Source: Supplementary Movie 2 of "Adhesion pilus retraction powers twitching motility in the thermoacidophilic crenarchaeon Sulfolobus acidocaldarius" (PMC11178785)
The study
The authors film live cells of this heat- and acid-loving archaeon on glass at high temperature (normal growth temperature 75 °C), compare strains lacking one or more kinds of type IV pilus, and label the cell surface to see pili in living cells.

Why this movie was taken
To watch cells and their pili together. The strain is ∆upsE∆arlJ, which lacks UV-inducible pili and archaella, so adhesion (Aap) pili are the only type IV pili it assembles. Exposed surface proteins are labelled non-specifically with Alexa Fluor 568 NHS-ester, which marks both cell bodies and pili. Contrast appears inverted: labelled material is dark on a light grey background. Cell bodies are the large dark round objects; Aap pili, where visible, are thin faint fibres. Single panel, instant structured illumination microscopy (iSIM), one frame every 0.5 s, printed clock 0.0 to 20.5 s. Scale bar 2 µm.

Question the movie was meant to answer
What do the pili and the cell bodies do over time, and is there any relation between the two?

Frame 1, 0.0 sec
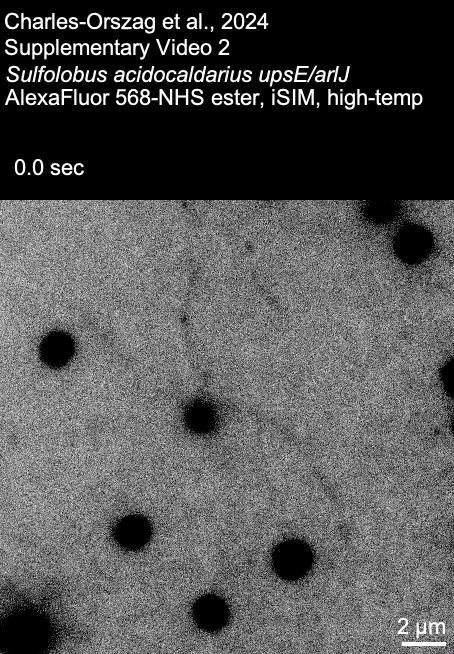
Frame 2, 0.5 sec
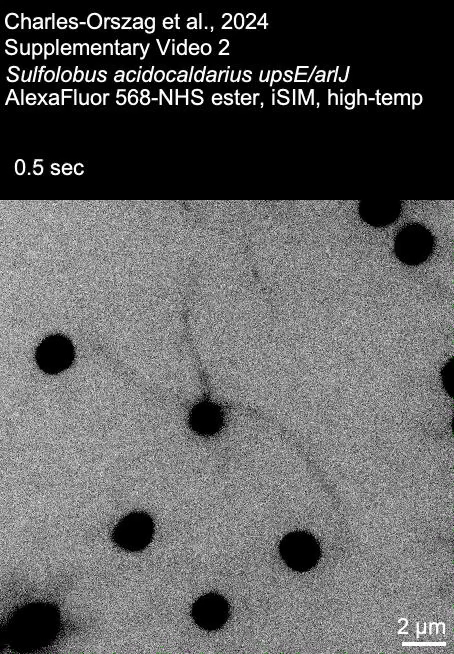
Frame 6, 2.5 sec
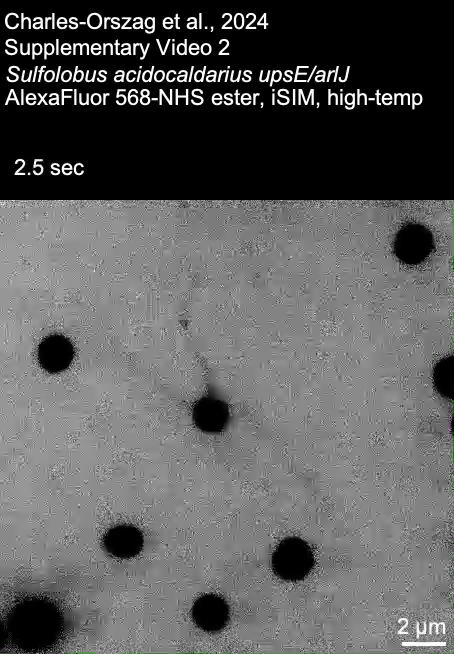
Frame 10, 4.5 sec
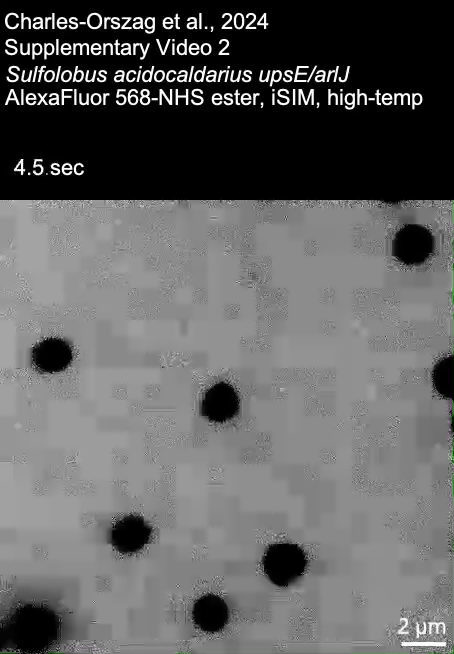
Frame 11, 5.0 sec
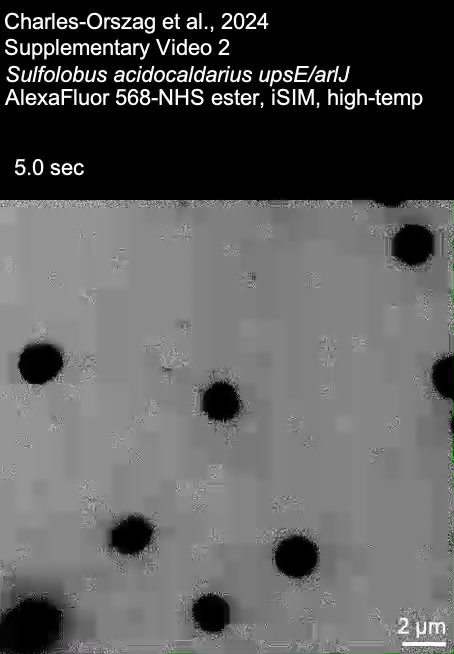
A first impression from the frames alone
One fixed anchor, at the fibre's original far end, predicts how the leading pilus pivots. In the frames, the early lower-right fibre ends just above the lower-right cell, about 7 µm from the central cell. I assumed that point stayed stuck to the glass and drew lines to it from later cell positions. By eye, the line should lie about 45-47° below horizontal at 9.0-10.5 s, about 57° at 15.0 s and about 65° at 17.5 s. The notes independently read about 45°, just over 50° and about 60°. The centre-to-anchor distance falls from about 7 to 5 µm over the same 8.5 s, near 0.25 µm/s. So the visible stub may be only the near part of a longer fibre whose tip was never lost, and the true shortening would be slower than the cell's path speed and smaller in proportion than the fall in visible length. Inference: the run is shortening toward one persistent anchor, with another load deflecting the path. A free fibre streaming in the flow should keep a constant angle, whereas this one steepens.

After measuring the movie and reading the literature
Leading pilus turns as if pinned far away
In one cell of this archaeon, the leading pilus swings by about 20 degrees as the cell slides sideways and keeps pointing at a spot near its earlier far end, as expected if its far part stays stuck to the glass, although a very long free fibre would swing almost as well.

A pilus stuck to the glass at its far end should turn to keep pointing at that spot when its cell is dragged sideways, and the distance should shrink. The first reader inferred this from stills of one Sulfolobus cell. The geometry holds for that one pilus; the attachment itself is not seen.

Three tests were needed. First, do the lines meet? In frames 19-36 the fibre steepens from about 46° to 66° below horizontal. A fan of lines fits best near (348,526), beside the fibre's early visible end. The reader's point, fixed beforehand, scores 1.46 against a best of 1.55; the lower-right cell scores 0.35 and a constant direction 0.46. Shuffled frames never exceeded 0.98 in 200 trials. How far out the point lies is poorly fixed.

Second, is there a dim far part on that line? Only suggestively, z 1.9. This is the most direct test and it is inconclusive.

Third, can a free fibre do the same? Constant streaming cannot, although drifting cells move at 37-41° early on. A free fibre as short as the visible stub cannot (0.45-0.65 at 2-5 µm), but a 10-12.5 µm free rod scores 1.48, nearly as good, and so does smooth body rotation (1.53). The anchor is preferred because it needs no extra coincidence with the early end, not because the fit separates them. Placebo searches on other cells mostly gave 0.33-0.61, with two sectors at 1.15 and 0.92.

The distance to the reader's point falls from 7.3 to 5.1 µm at 0.28 µm/s, slower than the path speed of 0.37 and close to the paper's 0.3 µm/s mean. Before frame 19 the distance to the fitted point barely changes while the fibre straightens. Net motion is about 8° below horizontal, so something else also acts on the cell; a trailing fibre keeps a nearly constant direction of about 200°. Compression hides the leading fibre around frames 10-18, so its identity with the early fibre is inferred. I found no support for the tether surviving the final hop.

No other movie shows the pivot: movie 4 is in line, and four were only viewed. The paper already draws this fibre as straightening and retracting, says pili seem tip-adhered, and marks a nearly fixed tip in another cell. What is added is a measured pivot in one run, and an untested caution about visible length: a modest new case of known multi-pilus mechanics.

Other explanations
1. Long free fibre swept back by the cell's own motion, about 0.13. For: hinged-rod model scores 1.48 at 10-12.5 µm. Against: lengths near the visible stub fail (0.45-0.65 at 2-5 µm, 0.94 at 6 µm, 1.30 at 8 µm), and a fitting rod must be longer than the cell-to-early-end distance of about 7-8 µm, constant in length, and happen to mimic that point.
2. Smooth rotation from cell rolling or a turning base, about 0.10. For: linear rotation scores the same, 1.53 against 1.54. Against: no reason to agree with the early end.
3. Fibre streaming in the flow, about 0.07. For: drifting cells streak at 37-41° in f16, f18 and f19, near the fibre's 44-48° at f19-20. Against: it steepens away from that; constant direction scores 0.46. Flow after f19 was not measured.
4. Compression or search artefact, under 0.05. For: two placebo sectors reach 1.15 and 0.92, and f8-18 are badly blocked. Against: shuffle and split tests.
5. A different pilus from the early one: not excluded, as the fibre is lost over about f10-18.

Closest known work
Nearest: PMC11178785 (source, opened): same cell and fibre, with retraction, tip adhesion and multi-pilus balance stated, and a fixed tip marked in Supplementary Fig. 2a. Left as new: only the angle geometry of one oblique run.
PMC5385500 (passages opened, P. aeruginosa model): surface-bound pili pulling together, release gives slingshots; simulated, no tracked pivot of a labelled pilus in passages read.
PMC4263163 (passage opened): slingshots change crawling direction more than pulls; from tracks.
PMC4449605 (passages opened, Neisseria): several retracting filaments give more direction changes; no fan fit in passages read.
PMC13203629 (review, passages opened): cites imaging of pilus extension and retraction, and Haloferax pili under flow.
PMC6581867 (abstract opening only): Tad pilus retraction reorients Caulobacter in flow.

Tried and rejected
Single-frame line detection in f1-18: unreliable. Anchor-registered averages: weak distal signal. Constant direction: rejected. Anchor at the lower-right cell: rejected, 0.35. Free hinged rod: rejected at 2-6 µm, not rejected at 10-12.5 µm. Tether surviving the f38-40 hop: distances stay similar (5.6 µm at f38, 5.5-5.2 at f40-42), but faint directions were broad, mostly 44-100°, not the predicted 105-110°; not supported. Movie 4 as a replicate: in-line motion, no test.

